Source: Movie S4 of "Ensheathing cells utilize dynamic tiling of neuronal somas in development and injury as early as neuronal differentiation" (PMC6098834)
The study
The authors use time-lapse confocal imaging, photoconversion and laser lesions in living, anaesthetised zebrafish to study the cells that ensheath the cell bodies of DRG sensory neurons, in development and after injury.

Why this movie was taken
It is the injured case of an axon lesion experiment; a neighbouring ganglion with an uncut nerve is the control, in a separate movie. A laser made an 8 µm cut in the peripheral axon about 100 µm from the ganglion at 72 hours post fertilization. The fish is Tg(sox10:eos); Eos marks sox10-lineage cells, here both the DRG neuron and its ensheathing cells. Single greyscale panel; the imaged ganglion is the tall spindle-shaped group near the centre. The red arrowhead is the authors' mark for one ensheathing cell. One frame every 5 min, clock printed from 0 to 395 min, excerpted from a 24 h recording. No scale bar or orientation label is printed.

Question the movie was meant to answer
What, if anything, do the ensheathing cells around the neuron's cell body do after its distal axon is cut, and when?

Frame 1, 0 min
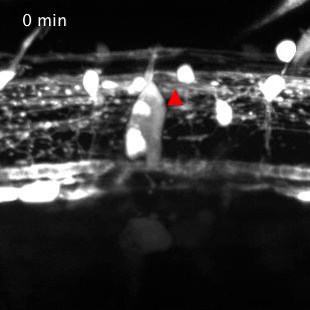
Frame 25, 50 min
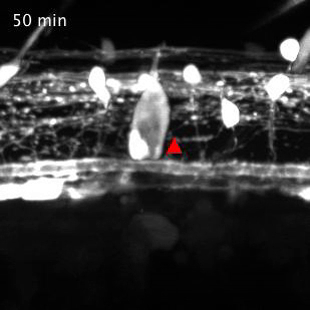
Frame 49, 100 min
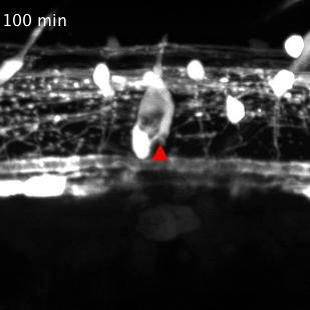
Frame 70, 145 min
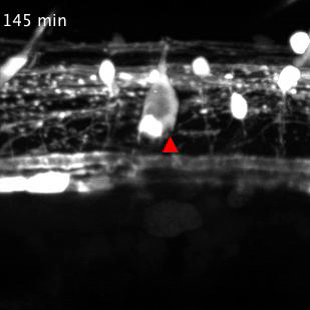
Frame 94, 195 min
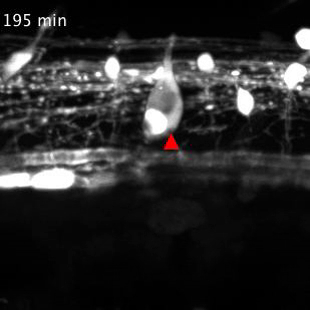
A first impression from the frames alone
The marked flank strip starts as a straight stalk running into the tract, so the basal retraction may include the neuron's proximal peripheral axon. In the frames, a moderately Eos-bright stalk joins the base to the tract at 0-20 min. It has a rounded or tapered end by about 45-50 min and ends well above the tract at 100 min. The notes read this strip as ensheathing cell, following the authors' arrowhead. Its grey level, straight course and continuity with the soma would also fit an axon hillock or proximal axon. Established: cut axons can retract or die back. Inference: part of the 'glial withdrawal' could be the injured neuron pulling in its stem, with the glia following passively. That would reverse cause and effect.

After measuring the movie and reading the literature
Cut nerve's ganglion stalk is probably glial, not axon
In one filmed fish ganglion, a broad stalk at the base narrows and withdraws after a distant nerve cut; it looks too wide for an axon, and one glia-labelled ganglion in the same paper does something similar without a cut, so it is more likely supporting-cell membrane, but no label in this movie proves it.

First, what could not be tested: no neuron-only label or raw z-stack exists for this ganglion, and only 1 axon-cut movie is available. Cell identity and cause are therefore inferred.

The shape change is real in this one ganglion. A broad grey stalk occupies the base at 0-20 min, narrows by 45-50 min, and has cleared by 95-110 min. Two details need correction. The stalk is not shown to run into the tract: most of its excess over neighbouring tract is gone just inside the tract's upper edge (a faint 6-12 grey levels remains at 0-5 min), the tract brightens about 1.6 times over 25 min, and Fig. 8b '0 min' shows a rounded free end. And the bright flank band and the stalk are not one object at the start: the band spreads down over the stalk, reaching about y157-160 by 45 min. When it starts depends on the threshold, from 0-5 min to 30-40 min, so it comes before the basal withdrawal by an uncertain margin.

Is the stalk axon? Probably not. It is about 13-14 px wide by eye against 5-7 px for the dorsal process. Photoconverted neurons in Fig. 3a have thin ventral neurites in 2 of 2 panels. In Fig. 4a, an uninjured ganglion with photoconverted ensheathing cells, a straight basal tail is present at 0-25 min and gone by 50-75 min (1 of 1 shown). In Movie S2 a green basal lobe shortens and leaves a thin axon (1 of 1, by eye), though there a glial cell was ablated. Movie S3, the uncut control, shows no withdrawal (0 of 1), but bright cells cover its base.

Evidence against my reading: the stalk's grey matches the soma at first, a hillock can be wide, and the base seems to empty inside bright rims at 75-90 min (by eye). Grey is a poor label, since the soma itself falls from 138 to 75. A beaded filament below the tract rises about 7 px in 25 min; one loose bead also rises, another does not, so a retracting stump is neither shown nor excluded.

The paper reports ensheathing-cell rearrangement in 5 of 5 lesioned ganglia and no neuron shape change at 0 and 24 hpi, which would miss a transient one. The nearest opened precedent is its own Fig. 4a. Limited searches found no report of this exact event. The reversed cause-and-effect reading is not supported; ordinary remodelling of ensheathing-cell membrane is most likely, at about 55%.

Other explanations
(1) Neuronal basal pole or hillock, later covered by the bright front and drawn in (about 25%). For: soma-like grey; apparent emptying inside rims (a check images). Against: whole-soma grey also falls 138 to 75 between 65 and 90 min, so grey is a poor identity label; the paper found no change in neuron area or shape in 5 lesioned neurons, though only at 0 and 24 hpi, which would miss a transient change. (2) Focus drift and projection as main cause of the withdrawal (about 10%; likely for the tract contact). For: tract changes brightness about 1.6 times and fades later. Against: the base clears while bright neighbouring parts stay in view; the control is stable. (3) True proximal-axon retraction with glia following passively, reversing cause and effect (about 5-10%). For: 1 thin beaded filament below the tract, roughly in line with the stalk, shifts from y185 to y178 over 0-25 min. Against: 1 nearby loose bead rises from y184 to 176 in 15 min, though another (y192) hardly moves vertically; at the lowest threshold the bright front advances from 0-5 min, before the end withdraws, but at stricter criteria it advances only at 30-40 min, so the lead over withdrawal (45-50 min) is short and order does not prove cause.

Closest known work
PMC6098834 (source, opened) is nearest: same ganglion and rearrangement, and Fig. 4a shows one glia-labelled basal tail withdrawing without axotomy. What is left as new is small: that the basal stalk in the cut case withdraws, and that its identity is unresolved. PMC3780720 (opened, passages): zebrafish lateral-line axotomy, degeneration of the distal fragment and regrowth from the proximal stump; different nerve, no retraction of the somatic stem in the passages read. PMC2726581 (opened, passages): two-photon axotomy method; no proximal retraction found. PMC12767089 (not opened, abstract in search): mouse satellite glia enclose soma and initial axon segment; no live injury.

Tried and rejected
Grey level as an identity test: rejected, since both cell types carry Eos and soma grey itself nearly halves. Beaded filament as proximal stump: not secure; one loose bead rises likewise, another does not. Automatic minimum for the dark basal hole caught background outside the ganglion (x157), so the hole is described only by eye. Automatic FWHM of the stalk was not computed; its width is read from printed profiles. Glial-front timing is threshold-dependent. One cross-axon row and the lower-line reference were unstable and not used. Tool calls are exhausted, so none of these could be redone.

